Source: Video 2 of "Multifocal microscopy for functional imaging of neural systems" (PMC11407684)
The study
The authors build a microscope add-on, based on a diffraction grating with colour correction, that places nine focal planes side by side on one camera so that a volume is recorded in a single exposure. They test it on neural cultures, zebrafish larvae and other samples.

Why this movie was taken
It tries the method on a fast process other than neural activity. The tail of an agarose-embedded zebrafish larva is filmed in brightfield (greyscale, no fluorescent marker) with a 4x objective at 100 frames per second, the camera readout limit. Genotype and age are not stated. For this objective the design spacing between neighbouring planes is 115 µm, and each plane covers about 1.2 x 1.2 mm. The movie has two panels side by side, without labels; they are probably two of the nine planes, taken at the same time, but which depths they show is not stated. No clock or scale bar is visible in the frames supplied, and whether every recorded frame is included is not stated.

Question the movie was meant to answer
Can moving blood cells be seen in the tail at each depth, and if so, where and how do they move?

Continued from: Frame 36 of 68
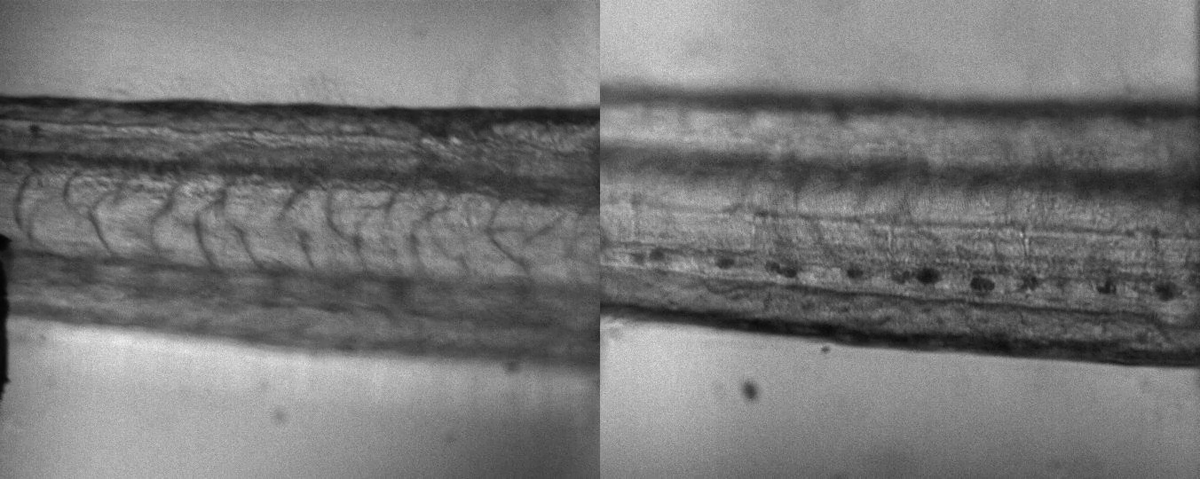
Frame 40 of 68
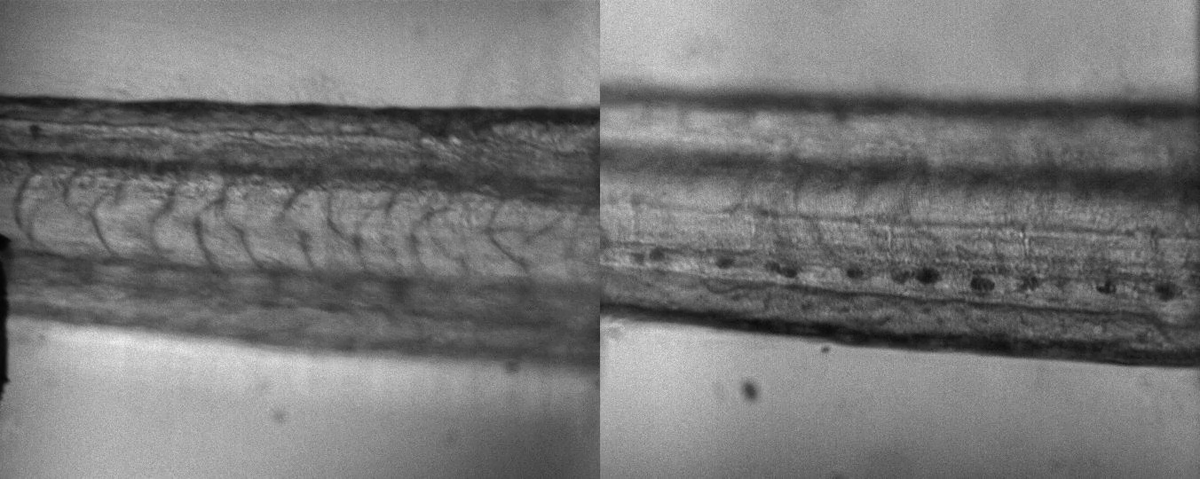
The artery nears the slowest flow seen so far, about 2 mm/s at the assumed scale, some 40% below its peak. Small, dark-rimmed grains in it still move tailward each frame while the notochord cell boundaries stay fixed. Flow never stops: the elastic arterial tree probably keeps blood moving between beats. The vein has eased only slightly, to about 0.9 mm/s. Between them, the red cell that passed the artery now lies on the vein's side, completing the venous route from dorsal vessel to axial vein.

At the melanophore depth, the cell in the arterial intersegmental vessel almost stalls, creeping dorsally at about 0.2 mm/s, in step with the slow artery. The two cells converging in the dorsal vessel meet at the junction and press together. The cell in the middle intersegmental vein rounds up as it reaches the deeper ventral end, and one in the headward stretch of the dorsal vessel still advances at about 1 mm/s. Muscle and pigment cells hold still.

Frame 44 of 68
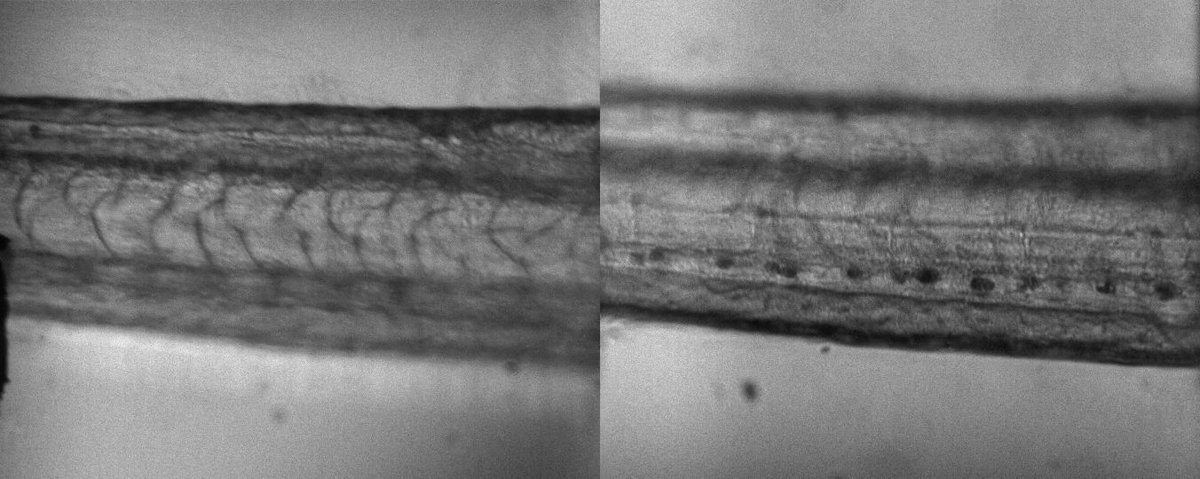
Arterial flow reaches its minimum over these four frames, about 2 mm/s at the assumed scale, still tailward along the notochord margin. The vein continues headward near 0.9 mm/s. About 430 ms have passed if no frames were skipped, and the flow has gone through a fast phase and a long decline, so this is probably the end of diastole.

At the melanophore depth, the two red cells pressed together at the junction begin to turn into the intersegmental vein between them. The cell in the arterial intersegmental vessel resumes its climb at about 0.4 mm/s. The middle vessel's cell lingers as a dark, rounded spot at its ventral end, where the vessel leaves the focal plane. At the headward end of the dorsal vessel, the moving cell thins and fades as it goes out of focus.

The dark band beside the notochord, the pigment cells and the segment borders are fixed. A thin line curving away below the melanophore row also stays fixed, and no cell passes along it, so it is more likely a tissue fold than a perfused vessel.

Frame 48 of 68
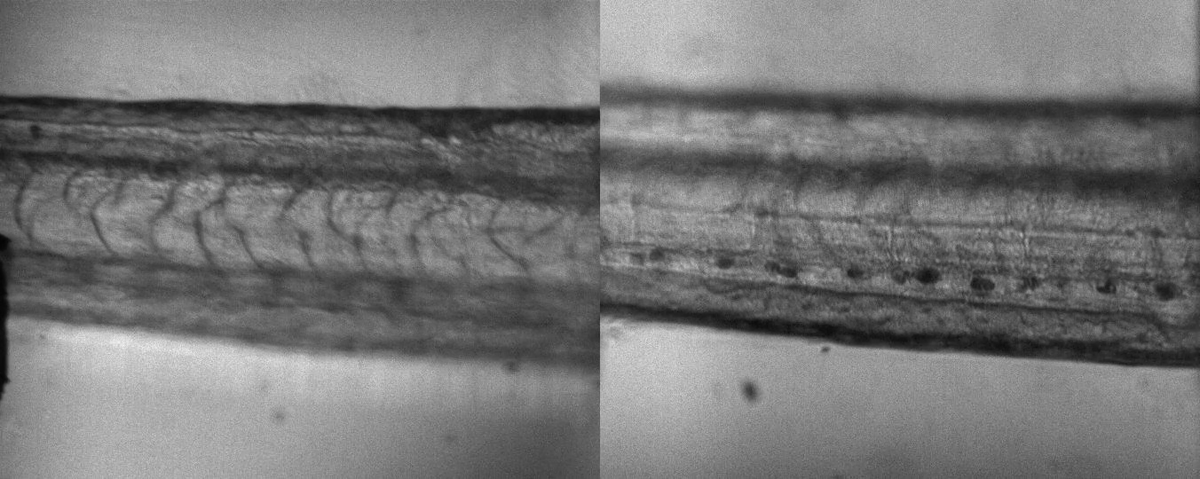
A new heartbeat reaches the tail. Arterial flow, at its slowest just before, speeds up from about 2 to 2.6 mm/s at the assumed scale within these four frames, while its direction stays tailward. The vein lags, at about 1 mm/s. The beat also reaches an intersegmental vessel: at the melanophore depth, the red cell in the arterial vessel quickens its dorsal climb.

The two cells that met at the junction enter the intersegmental vein one behind the other and stretch into a tandem column almost twice as long as a single cell. They slide ventrally past the fixed myoseptum. The cell in the neighbouring vein remains dark at its ventral end. The pigment cells, the horizontal line through the muscle and the segment borders keep their positions.

About 470 ms have passed if no frames were skipped. The early speed near 3 mm/s and its tailward direction are consistent with this second acceleration: both belong to the artery's systolic flow.

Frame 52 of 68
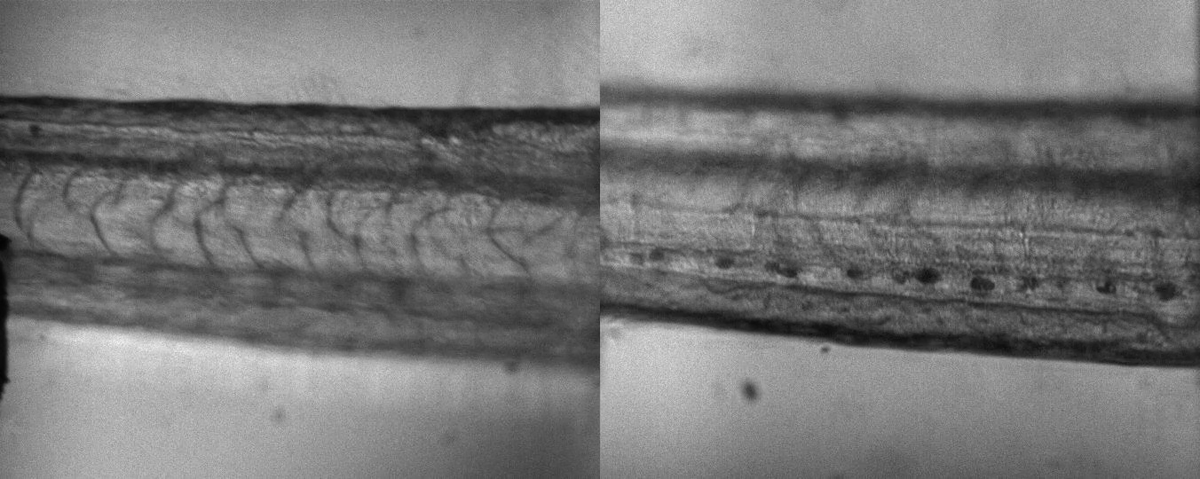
Systole accelerates the artery sharply, from about 2.6 to 3.5 mm/s at the assumed scale in some 40 ms if no frames were skipped. The vein, around 1 mm/s, barely follows. Blood reaches the vein mainly through small, resistive vessels, which take most of the pulse out.

The arterial intersegmental vessel at the melanophore depth shows the pulse in one cell. The cell that almost stalled at the arterial minimum now climbs dorsally at about 1 mm/s. In other work, arterial intersegmental flow is likewise strongly pulsatile, and venous flow much less so (PMC6294260). The tandem cells in the intersegmental vein descend at about the same speed, their bright core filling the crosswise line. Near the tailward end of the field, another red cell leaves the artery's side and enters a further intersegmental vessel dorsally.

The brightness changes along such crosswise lines are therefore passing cells, not noise. The soft patches beside the notochord on its dorsal side, and the pigment cells, stay in place.

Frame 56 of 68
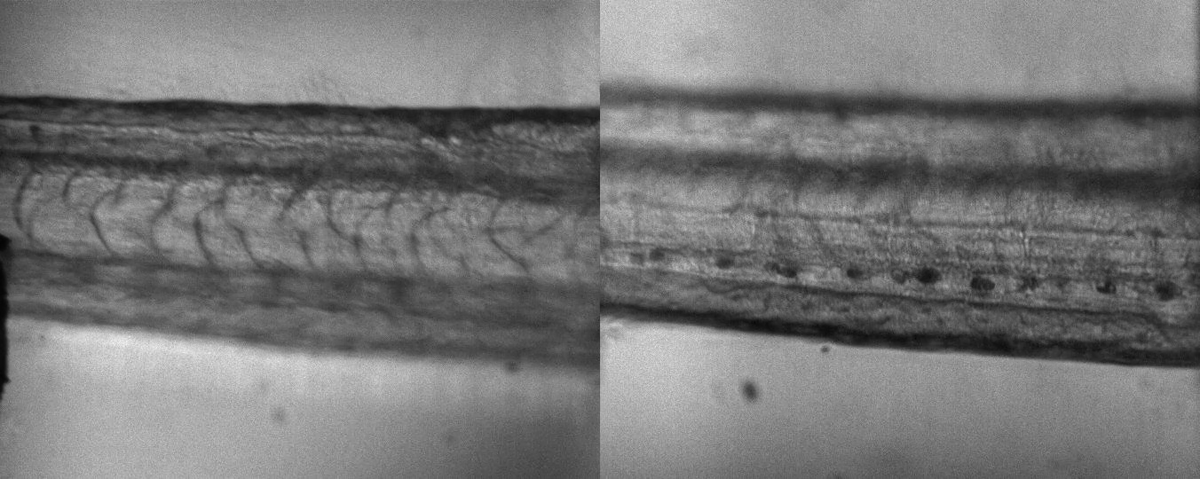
Arterial flow along the notochord margin reaches about 3.7 mm/s at the assumed scale, close to twice its slowest speed, and still tailward. Its dark and pale trains of red cells pass so fast that the texture seems merely to break up and re-form, while the notochord cell boundaries and the soft dorsal patches keep their places. The vein flows headward at about 1 mm/s.

At the melanophore depth, the climbing red cell reaches the top of its arterial intersegmental vessel, and a cell then appears in the adjoining dorsal vessel, moving headward. It is probably the same cell, in which case this is the supply half of the segmental loop. The tandem cells continue down the venous vessel in between. In the most tailward visible vessel, a red cell rounds the bend from the artery and begins to climb, changing from a round spot to a stretched one as it enters the narrow channel.

The pigment cells, muscle lines and segment borders hold still, so the systolic push moves blood without visibly moving the tail.

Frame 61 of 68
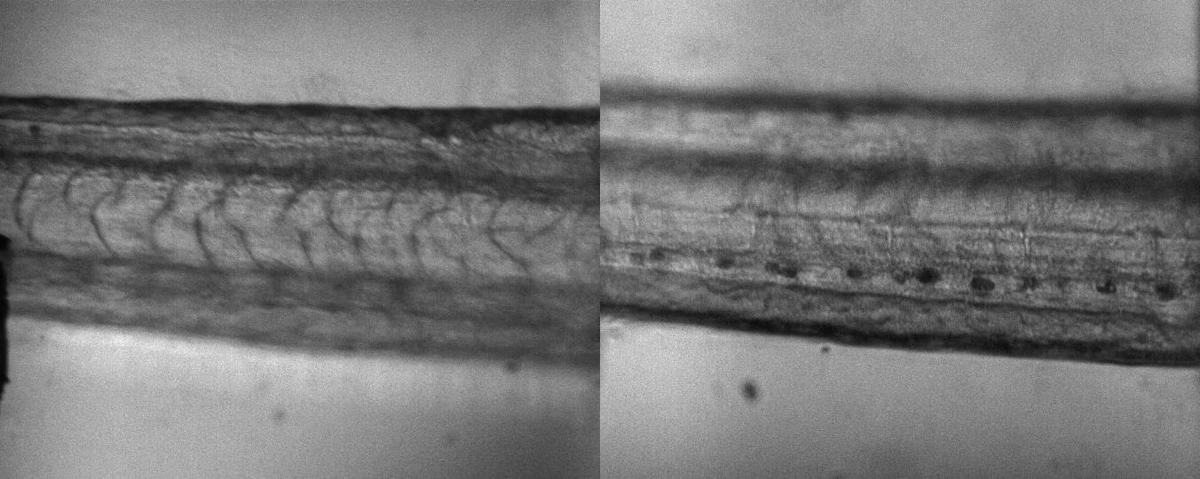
The artery passes a second peak, about 3.8 mm/s at the assumed scale, almost twice the minimum roughly 150 ms earlier if no frames were skipped. The first fast phase came near 100 ms and this one near 570 ms, which suggests a beat about every 470 ms, or two per second. That is plausible for a zebrafish larva, so frames were probably not skipped. The vein changes far less, running headward at about 1 mm/s.

At the melanophore depth, a red cell climbs dorsally through the tailward arterial intersegmental vessel at about 0.9 mm/s, drawn out between the muscle blocks. The same vessel's cell can also be seen, blurred, at the notochord depth. The tandem cells reach the ventral end of their venous vessel and turn obliquely toward the axial vein. In the headward dorsal vessel, a thin cell moves on toward the head.

Both bright crosswise lines remain as fixed tissue once their cells have passed, so each holds a myoseptum with a vessel running along or near it. Pigment cells and notochord walls stay in place.

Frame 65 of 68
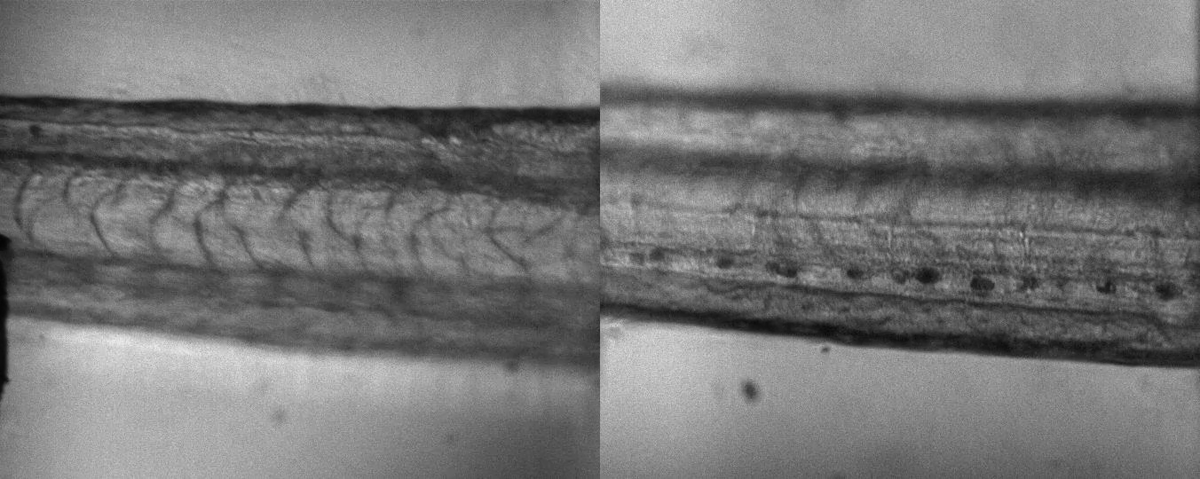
Arterial flow eases from its peak, to about 3.3 mm/s at the assumed scale, as it did after the first fast phase. It stays tailward along the notochord's ventral margin. The vein, farther ventral, flows headward slightly faster than before, about 1.1 mm/s.

At the melanophore depth, the red cell in the tailward arterial intersegmental vessel climbs to its dorsal end and begins to bend, still stretched along the channel. The tandem cells have left their venous vessel at its ventral end; at the notochord depth, two small dark cells follow each other obliquely toward the artery's edge, matching that exit. One vessel thus carries cells through both focal planes.

The pigment cells, the stepped lengthwise line through the muscle and the bright myoseptum beside it all keep their places, so the muscle stays relaxed. The axial vessels and the dorsal vessel now fix the anatomy: the grainy margin is ventral, and the melanophore row, beside the dorsal vessel, is probably dorsal.

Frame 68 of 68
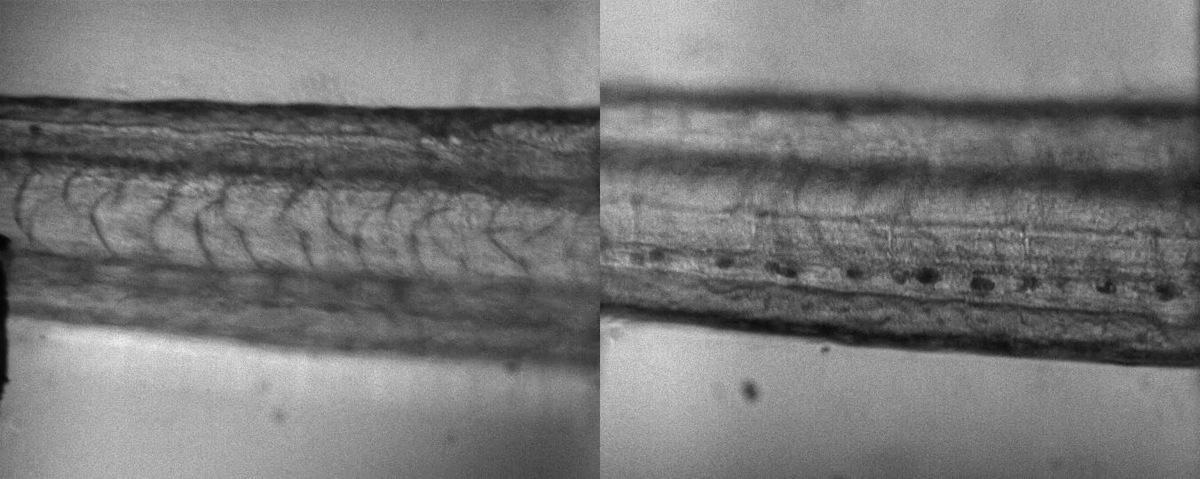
Red cells still stream through every part of the circuit as the movie ends. Along the notochord's ventral margin, they move tailward at about 3.3 mm/s at the assumed scale, gradually slowing after systole. Farther ventral, the vein carries others headward at about 1.1 mm/s. The notochord cell boundaries and the bright tissue line nearer the body edge stay unchanged, so this is flow rather than a muscle twitch.

At the melanophore depth, the cell that climbed the tailward arterial intersegmental vessel turns the corner into the dorsal vessel and swings round to lie along the body, moving headward. Pigment cells and myosepta hold still.

The pieces form a complete loop: artery, arterial intersegmental vessel, dorsal vessel, venous intersegmental vessel and vein, each with cells moving in the expected direction. The absolute speeds remain uncertain because the red cells look two to three times too large at this scale. The directions do not depend on scale, nor does the ratio of about three between arterial and venous speed.

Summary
The larval tail combines a stiff notochord, segmented muscle and a blood circuit driven by the heart, and this movie shows that circuit running without any label. Red cells stream tailward in the caudal artery along the notochord's ventral margin and headward in the caudal vein beyond it. At the melanophore depth, single red cells climb arterial intersegmental vessels, travel along a dorsal vessel (probably the dorsal longitudinal anastomotic vessel) and descend venous intersegmental vessels. Notochord walls, muscle lines, myosepta and melanophores keep their places over about 670 ms, if no frames were skipped, so no muscle twitch occurs.

Arterial flow is pulsatile. It is fast near 100 ms (about 3.4 mm/s at the assumed scale), slowest near 400–430 ms (about 2 mm/s) and fast again near 570 ms (about 3.8 mm/s), suggesting a beat every 470 ms or so. Venous flow stays between about 0.9 and 1.2 mm/s.

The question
Yes: moving blood cells can be seen at both depths, and the vessels differ between them. At the notochord depth, the artery and vein are in focus and flow in opposite directions, the artery roughly three times faster. At the melanophore depth, these two are blurred, but single cells can be followed in the dorsal vessel and in four intersegmental vessels: two carry cells dorsally and two ventrally. The same intersegmental cells appear in both panels at matching times, one depth showing the ventral end of a vessel and the other its dorsal course; this supports simultaneous recording. The flow is hard to see in single frames because the cells are faint against fixed, high-contrast tissue. Its direction and relative speed are secure. Absolute speeds are not: red cells would appear about 20–35 µm long, against a known 10 by 7 µm (PMC10721208), so the true speeds are probably two to three times lower. The artery would then run at roughly 1–1.5 mm/s, close to the 0.3–1.5 mm/s typical at 2–5 days (PMC9598615).

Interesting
1. One red cell probably shows a whole dorsal detour: tailward in the dorsal vessel, round a hairpin, back headward, then down an intersegmental vein (frames 1–50). Nearby, two cells converge on a single vein from opposite sides and descend in tandem, and one of them had probably just reversed direction. I am confident of the convergence and fairly sure of the reversal. It may mean that pressure differs little between neighbouring outlets; blocking one vein by laser should then redirect cells to the next.

2. The pulse weakens along the route. Arterial speed almost doubles between its minimum and the second peak, and a cell in an arterial intersegmental vessel nearly stalls and then climbs at about 1 mm/s at the assumed scale. The vein changes far less. Similar damping is known between arterial and venous intersegmental vessels (PMC6294260). A longer recording over many beats would measure it; little more than one beat is available here.

3. The probable melanophores form one row beside the dorsal vessel, about two per segment, so they are probably the dorsal stripe. Their spacing could follow segmental cues or repulsion between pigment cells, which I cannot separate. Mutants with disrupted segments would test this.

4. The notochord (about 170 µm), segments (about 270 µm) and red cells all look too large at the assumed scale. An older fish could explain the first two but not the cells, so the scale is probably wrong. A stage micrometer would settle it and calibrate every speed.

